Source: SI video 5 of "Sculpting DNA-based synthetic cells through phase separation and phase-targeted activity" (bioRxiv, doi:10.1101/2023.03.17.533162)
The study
The authors build cell-like particles, with no living cells, from cholesterol-tagged DNA nanostars that assemble into condensates with an inner and an outer phase. They coat them with small lipid vesicles to form a lipid shell, remove the outer-phase nanostars with an invader DNA strand, and test what the particles do when supplied with enzymes.

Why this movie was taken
One such particle, already coated, etched and washed, is filmed after adding T7 RNA polymerase and transcription mixture. The inner-phase (A2) nanostars carry a DNA template for the Broccoli RNA aptamer, which makes the dye DFHBI fluoresce. Three panels, apparently the same field: left, Broccoli-DFHBI (cyan); middle, lipid shell labelled with Texas Red DHPE (red); right, bright-field, where the DNA core and remaining DNA material lie inside the shell. Epifluorescence; 44 frames, printed clock 0 to 1220 min (about 28 min per frame if evenly spaced). Scale bar 20 µm. Channel and sample details are inferred from the text and matching figure.

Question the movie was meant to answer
After the transcription mixture is added, does the Broccoli signal change, where and when, and do the shape, size or integrity of the particle and its lipid shell change?

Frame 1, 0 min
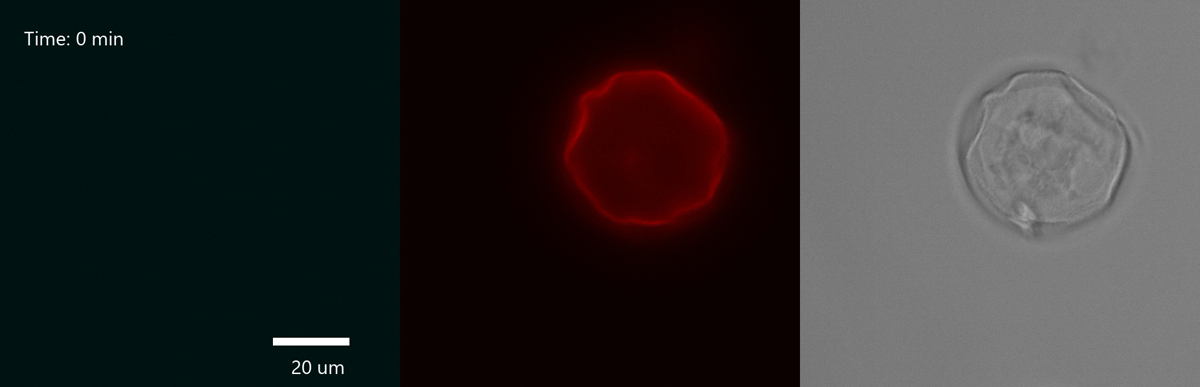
This particle is a cell mimic with no living parts: a core of cholesterol-tagged DNA nanostars inside a shell built from small lipid vesicles. Base pairing builds each nanostar; in related condensates, clustered cholesterol tags then link the stars into a nanoporous network that polymerase-sized proteins can enter [PMC9523701]. The inner-phase nanostars carry the Broccoli template, so the core acts as both scaffold and genome. T7 RNA polymerase (about 100 kDa) and nucleotides must reach that template from outside. The polymerase then makes Broccoli RNA, which folds and binds DFHBI, a dye that is nearly dark until bound. The signal therefore reports folded aptamer that has accumulated, not transcription rate directly. The experiment asks whether the shell admits the machinery and retains the RNA, and whether the particle survives the reaction.

At the start, no Broccoli signal rises above background in the particle or the surrounding medium, so little or no aptamer has built up. The Texas Red lipid forms an apparently unbroken rim about 40 µm across, though widefield imaging cannot exclude small pores. The rim is faceted and buckled inward on one flank, suggesting a slack or stiff shell rather than one rounded by tension, probably because etching removed the DNA that supported it. In bright-field, uneven DNA material still occupies much of the interior, and a compact clump sits at the shell's edge.

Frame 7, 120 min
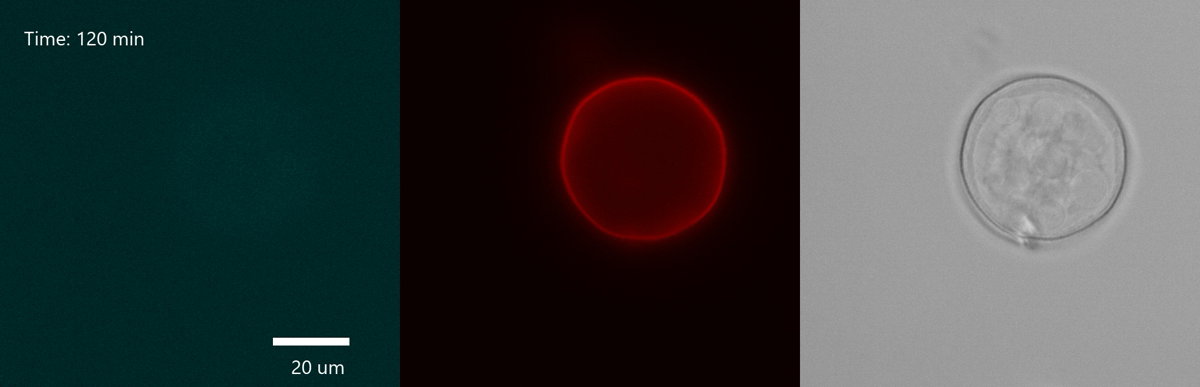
The shell inflates from a buckled bag into a smooth, nearly round one while the core begins to accumulate Broccoli aptamer. The lipid rim has lost most of its inward fold by 40 min and then smooths more slowly. Its long dimension barely changes (about 42 to 43 µm) while its short one grows from 38 to nearly 42 µm. Its outlined area rises by about 16%, so the volume could rise by up to a quarter, with no visible tear. This favours a slack, deformable shell over a rigid one. Water probably enters under osmotic or DNA-network swelling pressure, from the new buffer, reaction temperature or trapped RNA.

A very weak Broccoli excess is already present over the particle at 20 min, when the shell has only begun to round, and it roughly triples by 120 min. Polymerase has therefore probably reached the template within 20 min. Because both changes appear within the first 20-min step, the movie cannot say whether swelling or RNA comes first. Signal also rises evenly across the medium, which could mean aptamer released or made throughout the sample, or background drift. The textured DNA core and edge clump persist, so the scaffold has not dissolved.

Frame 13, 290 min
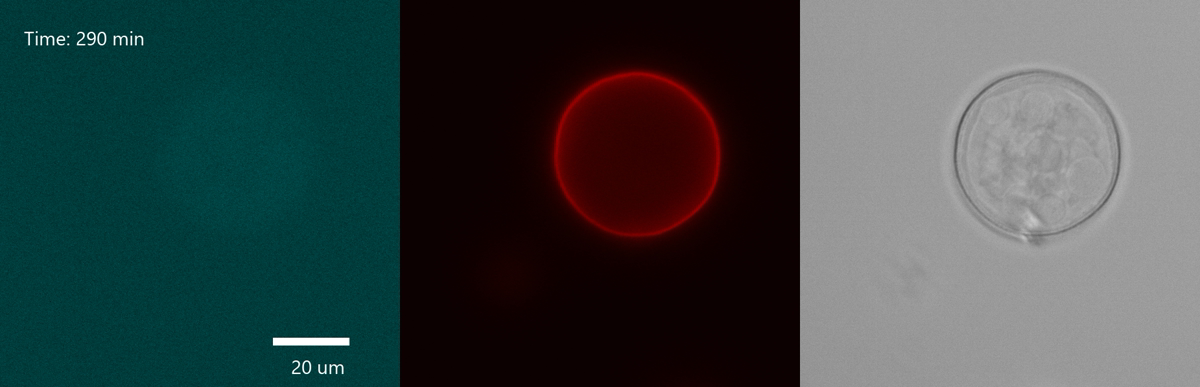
Aptamer keeps accumulating in the core, but more slowly: the particle's Broccoli-DFHBI excess grows by about half between 120 and 290 min, at less than half its earlier pace. The medium gains more than the particle does over itself, so the particle stays only modestly brighter than its surroundings. That excess suggests folded RNA is more concentrated inside, because a shell that merely excluded external aptamer should look darker than the medium. It is strongest over the DNA core and weaker in the thin clear gap under the shell, which fits RNA held in or near the network, although widefield blur mixes the two. The medium is evenly bright, with no plume spreading from the particle, so most of its rise probably reflects aptamer made or shed throughout the sample rather than leakage from this particle alone; background drift remains possible.

The shell loses its last slight flattening and becomes almost circular, with little change in diameter and no visible tear. It has probably taken up most of its slack, so further swelling would have to stretch it or add membrane. The textured core and edge clump persist, showing that RNA accumulation has not visibly dismantled the DNA scaffold.

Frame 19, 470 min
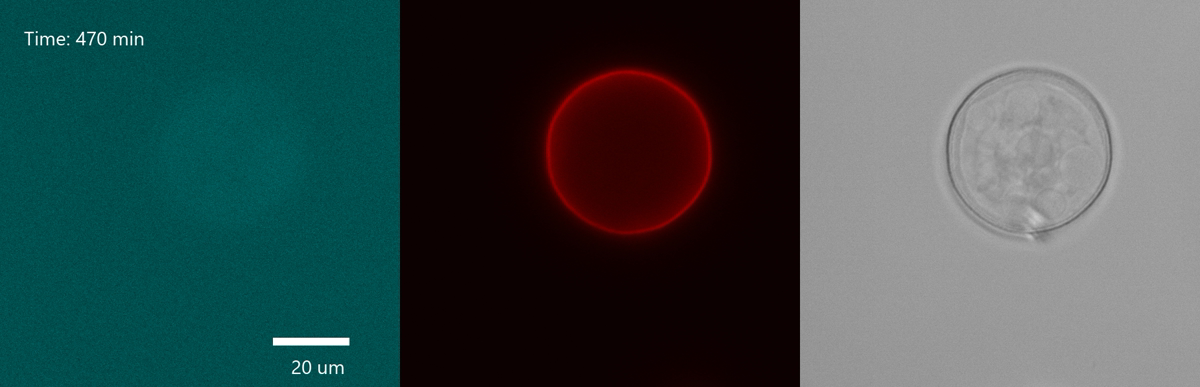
The particle's net gain of aptamer slows further while the medium continues to brighten. From 290 to 470 min the Broccoli-DFHBI excess over the core rises by only about a fifth, whereas the signal outside rises by about a third. A slowing excess would fit a core whose synthesis is fading, or one in which escape increasingly balances synthesis; the movie cannot separate these. Pores that admit polymerase could probably also pass RNA. The even brightening of the medium still points to synthesis or release across the sample, or to background drift, rather than to this particle alone.

Aptamer is not uniform inside: the excess is strongest over a large, smooth, round domain within the core, so some RNA probably stays where particular DNA domains are dense or rich in template.

The shell has stopped reshaping, staying round and about 43 µm wide with a continuous lipid rim. With its slack largely used up, it apparently resists further stretching, or leakage relieves the pressure; continued RNA accumulation produces no visible swelling. The textured DNA core and edge clump also persist, so hours of transcription have not visibly broken down the scaffold. They turn together by about ten degrees, a slow passive roll of the whole particle.

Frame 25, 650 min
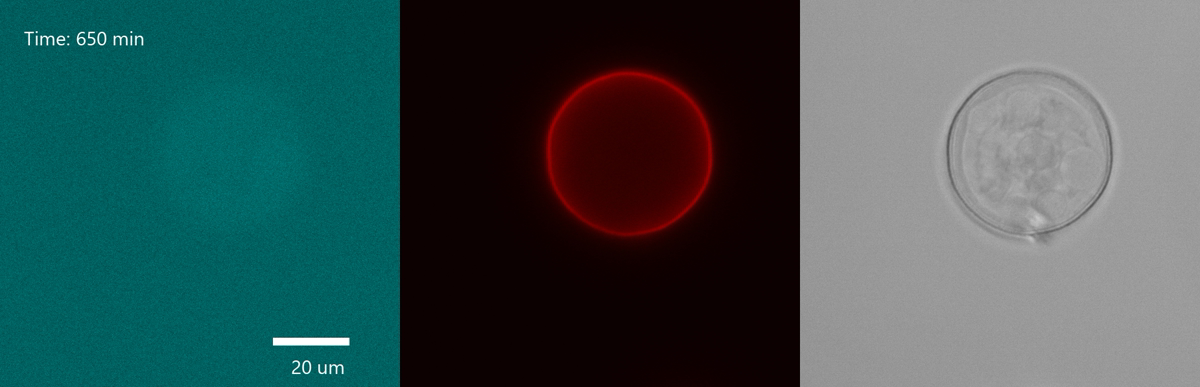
The core approaches a ceiling in aptamer content nearly 11 hours in: its Broccoli-DFHBI excess rises only about a tenth from 470 to 650 min, while the medium brightens by almost a quarter. Synthesis in this particle may be fading as polymerase or nucleotides run down, or the core may hold nearly as much RNA as it can while the rest escapes. Because the medium is uniformly bright, its continued rise need not come from this particle.

The excess follows the core's structure, remaining brightest over the large round domain and dimmer in the clear gap under the shell. Some aptamer is therefore probably retained in or near the DNA network, perhaps on nascent transcripts or by base pairing, although widefield blur hides how much is free in the lumen.

The lipid shell stays round, continuous and essentially the same width, so the RNA made neither swells nor ruptures it. Inside, the DNA core persists, but its outer boundary now stands out more clearly from the shell, with a slightly wider clear gap along one flank. The core may be contracting or loosening from the membrane as the network rearranges, but a small focus shift could look similar. The edge clump remains attached.

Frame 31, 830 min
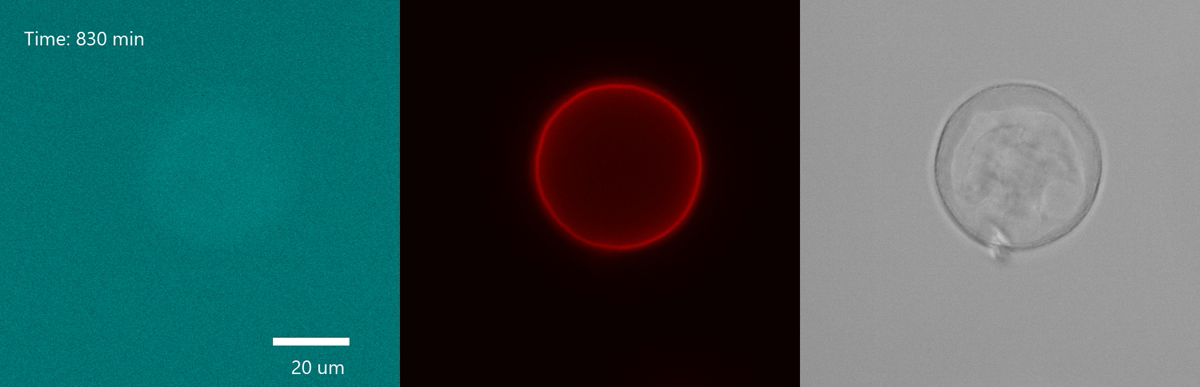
The DNA core now separates from its lipid shell, extending the loosening suspected at 650 min. From about 740 min the clear gap on the side opposite the edge clump widens from roughly 3 to 5 µm, while the core's outline narrows by only about a twentieth. The core may be compacting as nanostars rearrange, eroding as strands dissolve, or being squeezed osmotically by RNA in the lumen; the frames cannot separate these. It stays close to the shell beside the clump, perhaps because residual DNA tethers it there.

The whole particle also drifts and rolls: clump and core features turn together by about 20° from 680 min, and the clump starts to move outward in projection. The core and shell are therefore seen from a slightly changing angle, which may account for part of the one-sided widening.

The shell stays round, continuous and about 43 µm wide, so it no longer needs a shell-filling core to hold its shape.

Broccoli-DFHBI excess over the core is nearly level, while the medium keeps brightening, so net accumulation in this particle has almost stopped. The excess shrinks slightly and shifts with the core, which favours RNA held in or near the network over aptamer spread evenly through the lumen.

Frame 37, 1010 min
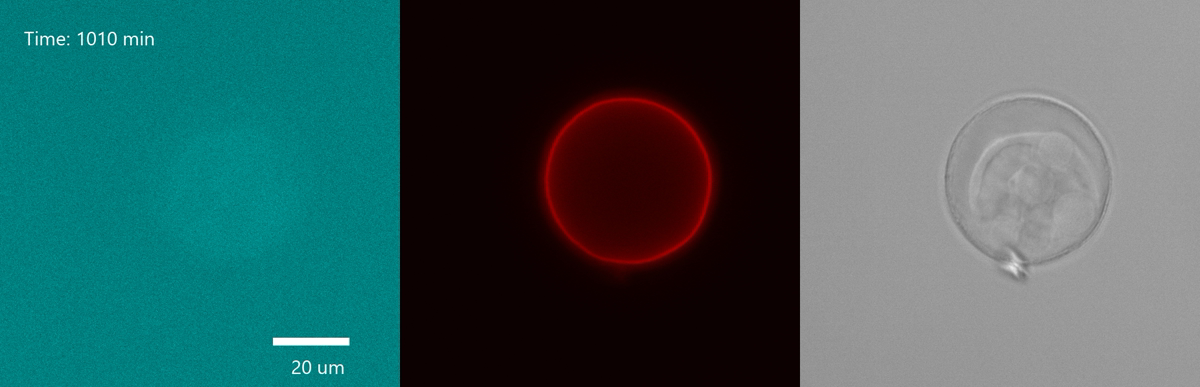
The DNA core comes to lie off-centre beside the edge clump, widening the gap on the far side from roughly 5 to 8.5 µm. Most of this appears by about 890 min, then slows. The sharpest step, between 830 and 860 min, coincides with the particle shifting sideways, the clump swinging from inside the shell's outline to just outside it, and a change of focus. The particle has therefore probably rolled out of plane, bringing an already eccentric core into side view, so the gap's growth mixes true retreat with a new viewing angle. The core itself shrinks only slightly; residual adhesion or a DNA tether near the clump probably holds it there. Its smoother, continuous outline fits a network relaxing into a more compact condensate, though slow loss of strands remains possible.

Broccoli-DFHBI excess shifts with the core, is brightest over its rounded domains, and is only about a third as strong in the clear gap, where blur may supply part of it. Some aptamer is therefore probably held in or near the DNA network. The core's excess no longer grows appreciably while the medium keeps brightening, so this particle shows no clear net gain.

The shell stays continuous, nearly round and about 43 µm wide, so it does not collapse onto the retreating core, as expected if water and solutes fill the vacated space.

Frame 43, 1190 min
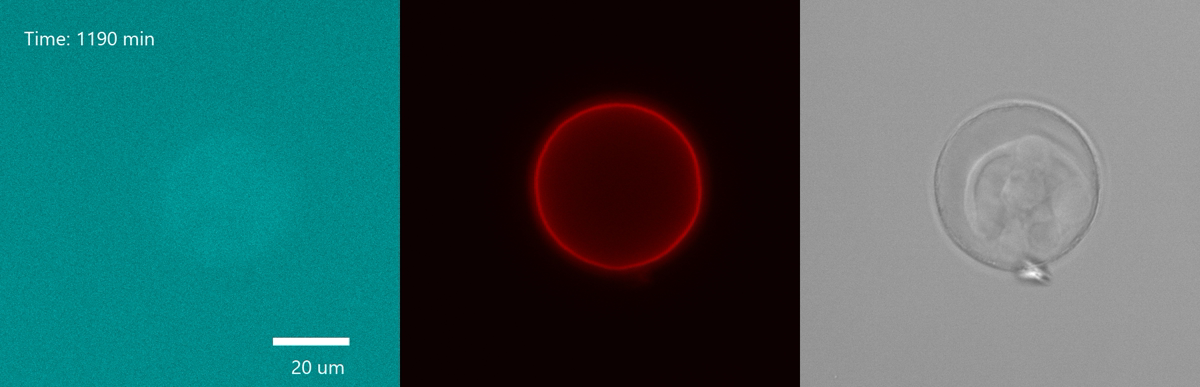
The particle turns as one body: the edge clump, the DNA core, the clear gap and slight irregularities in the lipid shell all rotate together by roughly 20°, mostly between 1040 and 1070 min, then stay nearly still. A brief disturbance or release from the glass probably caused this passive roll. The shared rotation supports the idea that the core is mechanically coupled to the shell, probably near the clump. The shell departs from a circle by less than half a micrometre, so it is close to fully rounded.

The core is still compacting very slowly: the far-side gap grows from about 8.5 to 9.5 µm and the Broccoli-bearing area narrows by a few percent, so its rearrangement is slowing but probably not finished. Broccoli-DFHBI excess over the core stays flat or slips slightly, while the medium brightens more slowly than before. The total light over the particle rises only because the medium does, so net accumulation in the core has apparently ended; synthesis could have stopped, or could continue in balance with escape. Background drift cannot be excluded. The excess still marks the core's round domains, which fits retained RNA. After nearly 20 hours the shell remains about 43 µm wide and visibly unbroken.

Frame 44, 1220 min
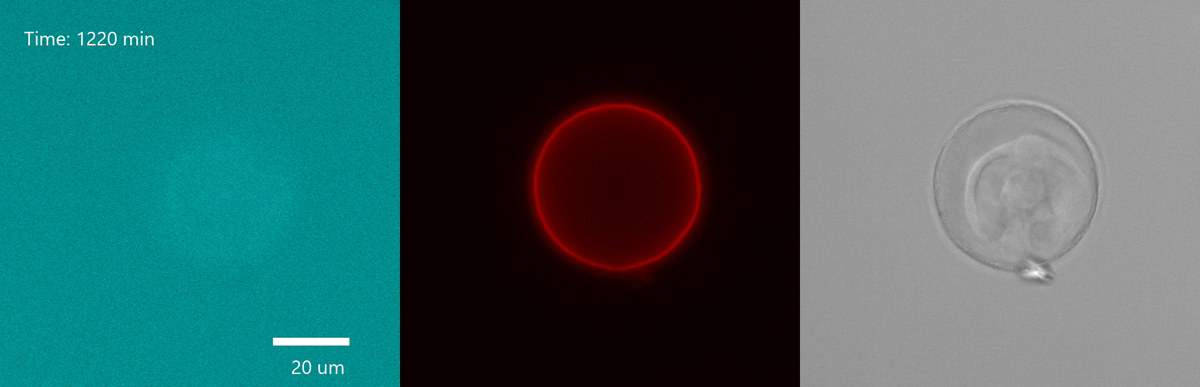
The particle ends the recording in a near-steady state: between 1190 and 1220 min the DNA core, edge clump and lipid shell keep their shape and arrangement, apart from a roll of a few degrees. Any change in Broccoli-DFHBI is within the frame-to-frame variation. The core stays settled beside the clump without visible further retreat over this step, which fits a relaxed network probably held by residual adhesion there. The Texas Red rim remains unbroken at about 43 µm, so the shell has survived some 20 hours of reaction without visible rupture.

Broccoli-DFHBI remains only about 6% brighter over the particle's centre than in the bright medium, and this excess is no larger than it was hours earlier. The level excess shows that the core no longer gains aptamer faster than it loses it, but one short interval cannot show whether transcription has stopped. Retention of aptamer by the core is supported by the signal's match to the core's domains, while leakage through the shell remains likely but unproven.

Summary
The particle is a non-living cell mimic: a DNA-nanostar core carries the Broccoli template inside a lipid shell, and T7 RNA polymerase must enter to transcribe it. Broccoli-DFHBI reports accumulated folded aptamer. At 0 min the shell is buckled and no signal rises above background. By 20 min the shell has begun to round and a very weak Broccoli excess is already present over the particle. By 40 min the shell has lost most of its inward fold, and by 290 min it is nearly round, probably through osmotic or network swelling. The particle's excess grows quickly to 120 min, then ever more slowly, and is nearly level from about 650 min. The medium keeps brightening to the end at a declining pace. The excess follows the core and is brightest over its round domains. The shell stays about 43 µm wide without visible rupture. From about 650–740 min the core loosens from the shell, compacts modestly and comes to lie toward the edge clump, mostly by 890 min, while the particle drifts and rolls. Core, clump and shell roll together again at 1040–1070 min, then change little to 1220 min.

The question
The movie answers partly. Broccoli signal does increase: it is absent at 0 min, detectable over the particle at 20 min, and higher in both particle and medium at 290, 650, 1010 and 1220 min. The particle's excess over the medium reaches about half its final size by 120 min and changes little after 650 min, so the later brightening over the particle is mainly that of the medium. The medium is uniform, with no plume around the particle, and it also brightens in two companion recordings (SI videos 6 and 7), so its rise need not come from this particle. Leakage, synthesis elsewhere and background drift cannot be separated; no control without polymerase or template was seen. The structural answer is clearer. The shell rounds between 0 and 290 min, its outlined area growing by about a sixth, then keeps its size and continuous rim to 1220 min. The core visibly separates from it by 830 min. Small pores would escape detection, and transcription is not shown to cause either shape change.

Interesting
1. The shell starts rounding and Broccoli appears within the same 20-min step, so their order is unresolved. A companion particle (SI video 6) stays buckled to the end despite a much larger Broccoli excess relative to its medium, while another (SI video 7) rounds between 80 and 100 min. RNA accumulation alone therefore seems insufficient to round every shell; buffer-driven osmosis, DNA swelling or differences in shell permeability may decide. Test by omitting polymerase or nucleotides, and by varying external osmolarity.

2. The core separates visibly only after 11–12 hours, remaining close to the shell beside the clump. The network may slowly relax, lose strands, or respond to falling free magnesium as transcription releases pyrophosphate. Part of the apparent retreat, especially the step at 830–860 min, coincides with an out-of-plane roll and focus change, so the true displacement is uncertain. Separation is clear; the mechanism and tethering are guesses. Test with confocal stacks of labelled nanostars, no-polymerase controls, added magnesium or pyrophosphatase, and gentle flow to probe attachment.

3. The aptamer excess levels off while the medium still brightens, and it maps onto the core, with only about a third as much in the clear gap. The DNA network probably slows or binds some RNA. In related template-bearing condensates, polymerase enters the DNA network and newly made Broccoli diffuses outward [PMC9523701], so escape is plausible here. Co-localization with the core is fairly clear; whether the plateau means fading synthesis or balanced escape is not. Test with external RNase, size-graded fluorescent dextrans, confocal imaging and photobleaching of labelled RNA, with template-free particles as controls.

